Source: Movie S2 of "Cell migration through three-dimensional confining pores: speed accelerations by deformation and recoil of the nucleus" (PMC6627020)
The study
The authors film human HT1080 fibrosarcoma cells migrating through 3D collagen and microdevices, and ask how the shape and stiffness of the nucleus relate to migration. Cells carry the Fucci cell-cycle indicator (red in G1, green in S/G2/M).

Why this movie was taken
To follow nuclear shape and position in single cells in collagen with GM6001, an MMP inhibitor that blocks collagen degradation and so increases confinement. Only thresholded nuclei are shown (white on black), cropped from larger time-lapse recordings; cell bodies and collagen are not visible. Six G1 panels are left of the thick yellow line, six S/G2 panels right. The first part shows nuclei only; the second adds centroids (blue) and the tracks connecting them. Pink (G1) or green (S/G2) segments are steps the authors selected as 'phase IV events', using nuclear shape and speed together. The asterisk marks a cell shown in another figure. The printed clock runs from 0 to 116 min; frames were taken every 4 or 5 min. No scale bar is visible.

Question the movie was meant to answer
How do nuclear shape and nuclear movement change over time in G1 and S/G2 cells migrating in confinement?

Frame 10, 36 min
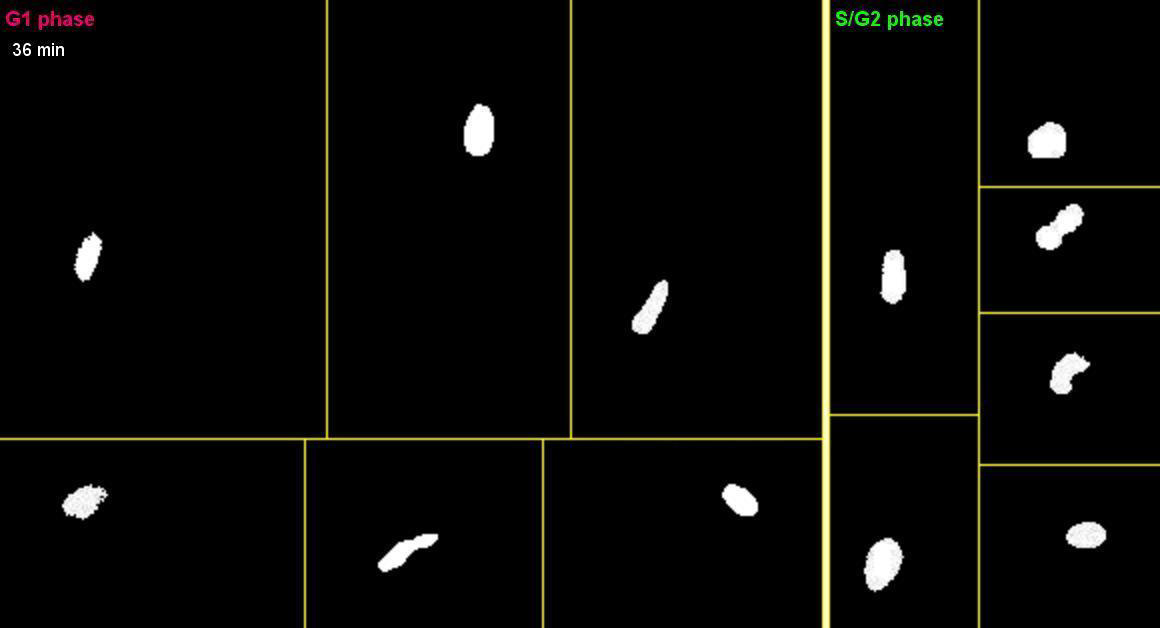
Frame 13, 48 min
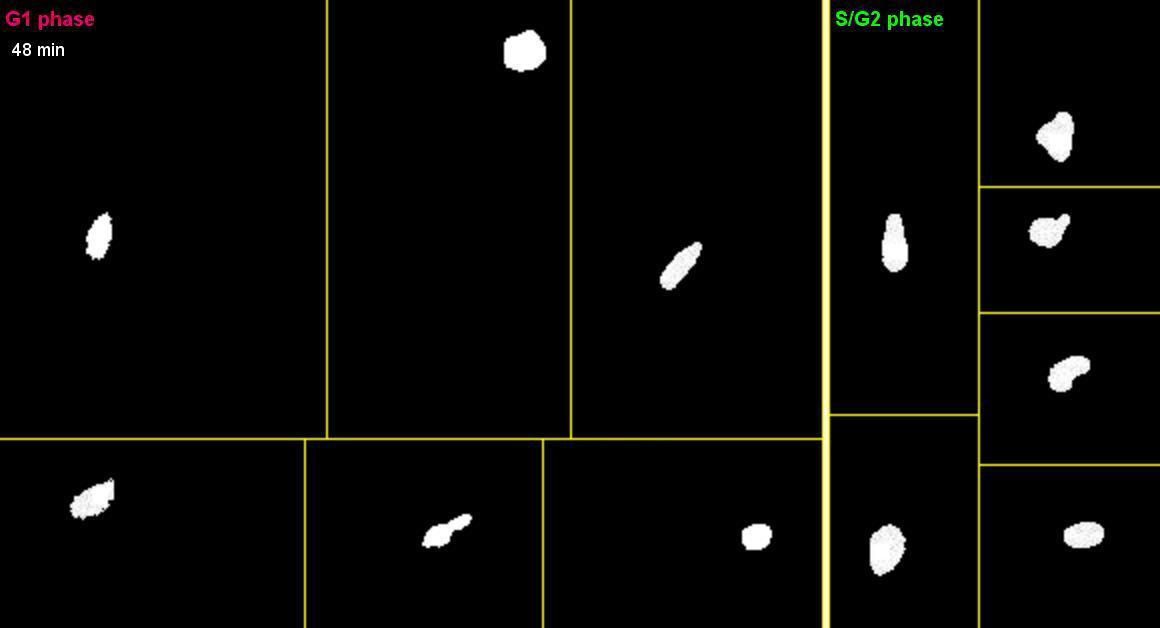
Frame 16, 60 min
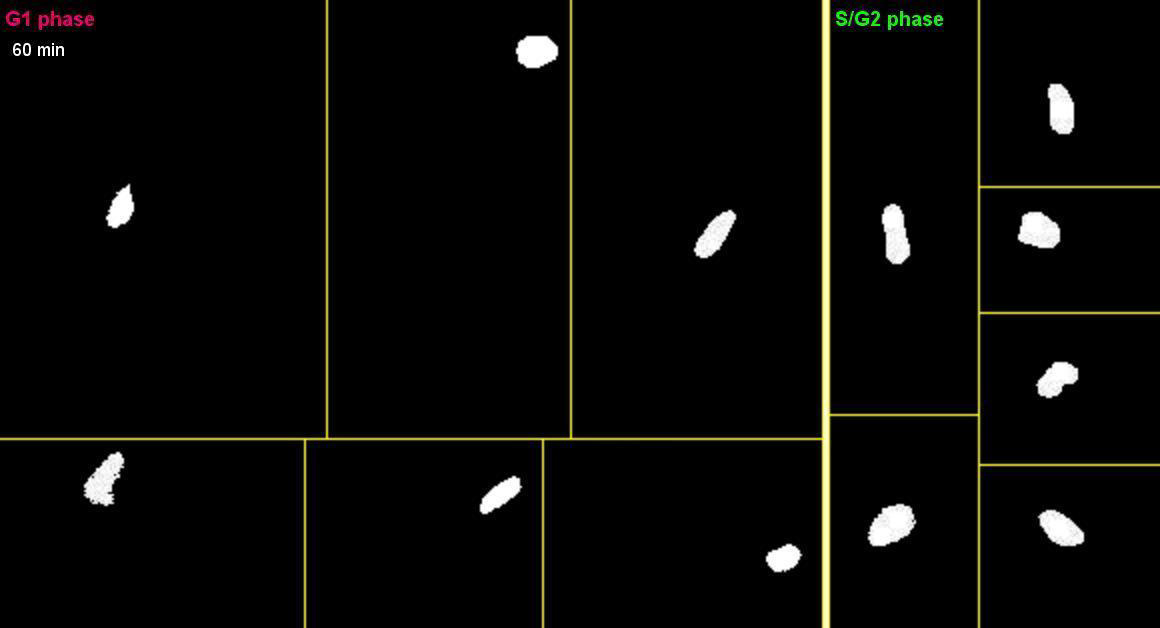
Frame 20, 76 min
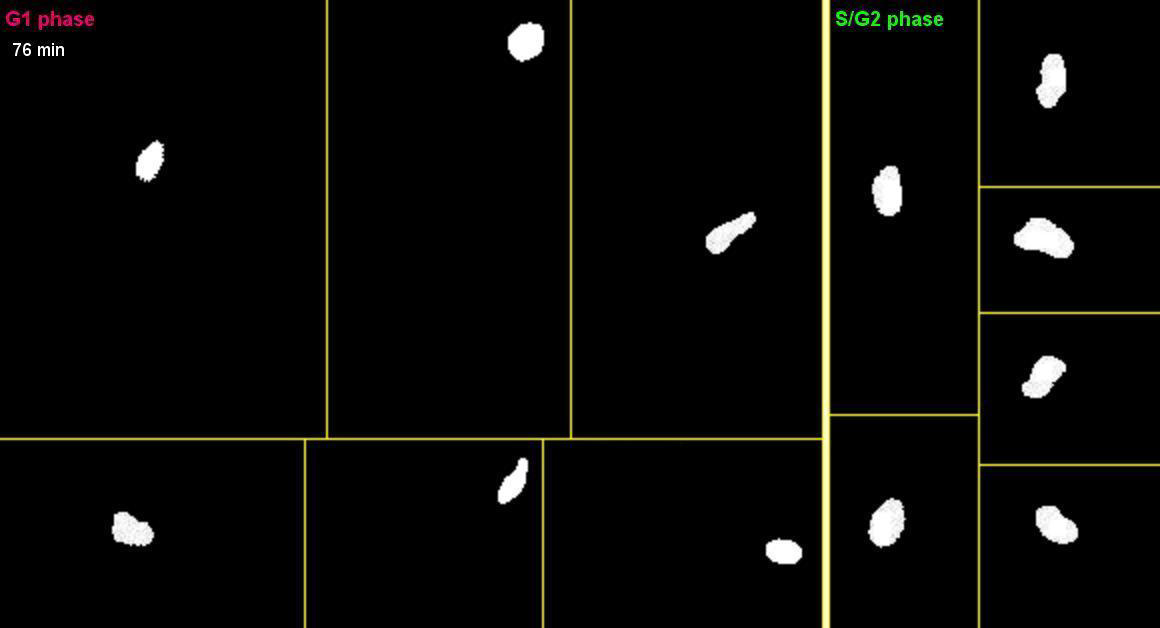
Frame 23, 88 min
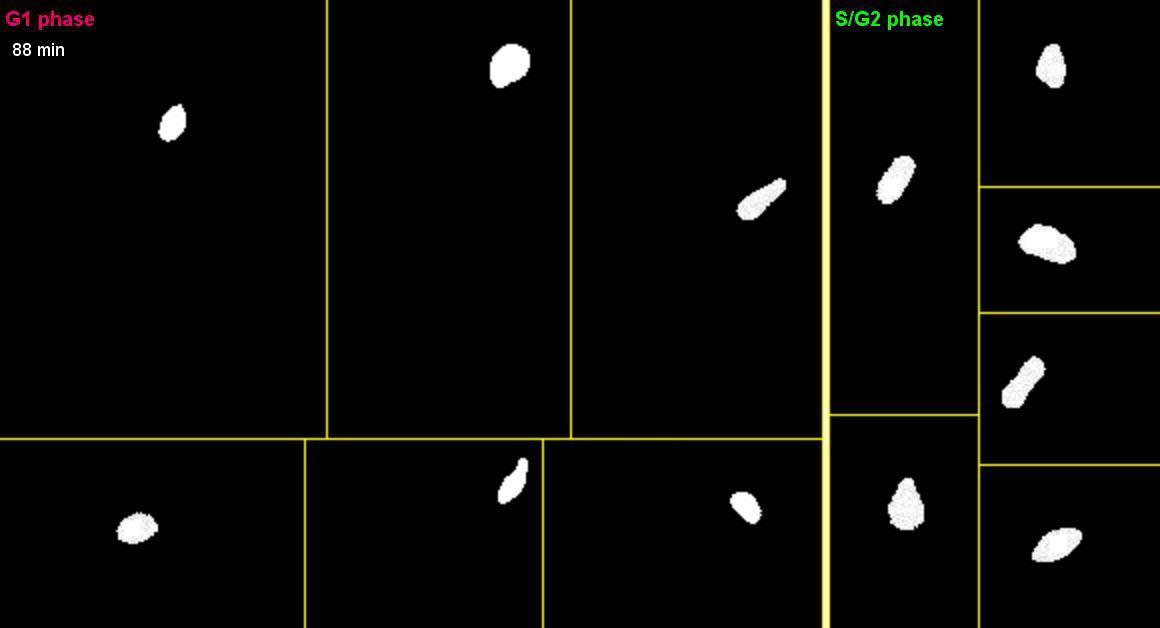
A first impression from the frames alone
A nucleus abandons the branch holding most of its bulk and empties into a smaller lobe growing from its base. The nucleus first extends upward. By 64 min a large upper lobe and a small basal lobe are joined by a tight neck. By 68 min most of the mass is in the former small lobe with only a thin tail above, and by 72 min it is one compact oval. The later centroid track shows an upward spur followed by a turn down and to the right. The notes read this as rounding a corner, but it also fits a nucleus straddling two pore branches in which the minority lobe wins. That would mean the final route is not set by where most of the nucleus already lies, but by which side is pulled or less resisted. The branch geometry and the force are inferred.

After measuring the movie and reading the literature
A nucleus withdraws its larger half and turns
In one of twelve filmed cancer-cell nuclei squeezed in collagen, the nucleus pushed one way until that arm held about two thirds of its visible area, then within eight minutes pulled the arm back and moved off on the side of its smaller arm; why it did so cannot be seen.

A nucleus entering a narrow pore usually sends a small lobe ahead, and that lobe grows until the rest follows. A small lobe beating a large one is therefore expected. The unusual case is a nucleus that first moves into one space and then comes back out.

One of the twelve nuclei in this movie does look like that. Between 52 and 64 min the lower-left G1 nucleus pushes upward, until its upper arm holds 69% of the visible area. At 68 min the arm has shortened and holds 45%; at 72 min a single oval lies below and to the right, and the track then turns that way. The two steps are 23 and 27 px, after six below 10 px. The authors marked the second as phase IV. The first reader's 'thin tail' at 68 min is wrong, and the majority state rests on one frame.

How often does it happen? A single rule over all twelve nuclei finds this event as the only deep-necked reversal. At a looser limit, 1 of 4 G1 episodes scores, and S/G2 gives 1 of 2 or 0 of 2 depending on the time window. The remaining three G1 episodes are ordinary forward entries. Looser still, more events score, but by eye they are elongated nuclei with near-equal ends.

Movie S4, with the cell body labelled, shows a nucleus leaving side bulges and moving toward the long leading protrusion. It is weaker support than it first seemed. One event passes the rule only with a three-frame or longer window. The other fails because the nucleus had hardly moved toward its larger lobe beforehand, and its smaller lobe was already at the front. The microdevice and low-resolution movies gave no further case in sampled frames.

So the movement is seen; the branch, the volume and the force are not. A bent single path remains possible. So does an out-of-focus upper lobe: the paper's Figure S2B shows focus alone raising apparent area.

The paper reports lateral swinging with recoil and draws the S4 stages, but pictures phase IV as forward passage. Neutrophils at forks also choose late, without nuclear position predicting the turn. What remains is a single case: a step counted as recoil that ended a withdrawal and turn. Three-dimensional imaging with visible collagen would be needed to say more.

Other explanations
1) One continuous bent path (nucleus folded round a corner), about 27%. For: single neck, V shape. Against: upper tip advances for 12 min and then withdraws. 2) Projection or focus exaggerating the upper lobe, about 20%. For: the majority state is one frame; projected area swings 922-1313 px; the paper's own Fig S2B shows area rising when a nucleus is out of focus; masks hold no intensity. Against: the tip retraction and direction change do not depend on lobe share. 3) Merge with a second nucleus, about 3%: gradual shape change and no leftover object. 4) Duplicated frames or drift, below 1%: six different areas in f14-19. For Movie S4 a further rival is ordinary front-lobe entry: in event a the smaller lobe had already been the front lobe since about 60 min and the larger one may be just the rear swinging sideways.

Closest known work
Nearest: the source PMC6627020 (opened): same swinging, rounding and speed peaks; does not compare lobe size with route. PMC10150694 (passages opened): neutrophils at symmetric forks; nucleus position does not predict the turn until late; differs in that the nucleus usually stays behind the apex at retraction and is not the split object. It says nuclear or MTOC position was a determinant in dendritic cells (cited work not opened; PMC7217284, tried from memory, is not in the open collection). PMC9376816 (passages opened): nuclei pass posts by deep invaginations between lobes and are not held up; no competition outcome. PMC11338266: abstract only. Left as new: one nucleus whose larger projected lobe was withdrawn, in a step scored as phase IV.

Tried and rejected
Against the reading: the automatic count finds no second deep-necked reversal among the 12 nuclei; most scored G1 splits go toward the smaller lobe without prior motion into the larger (3 of 4 at <0.85), which is ordinary front entry; S4 event a fails the prior-motion threshold (-0.26) and event b passes only with windows of 3 frames or more; the f17 reversal is not scorable over a 1-frame window. Ordinary cases in the same nucleus: f24 trailing tail, f26 front lobe filling. Two-nuclei merge and panel clipping rejected. No match of this cell to a sampled track list in Movie S1, not exhaustive. My first draft called S4 event a a clear repeat and spoke of 'some' phase IV peaks; both are withdrawn.

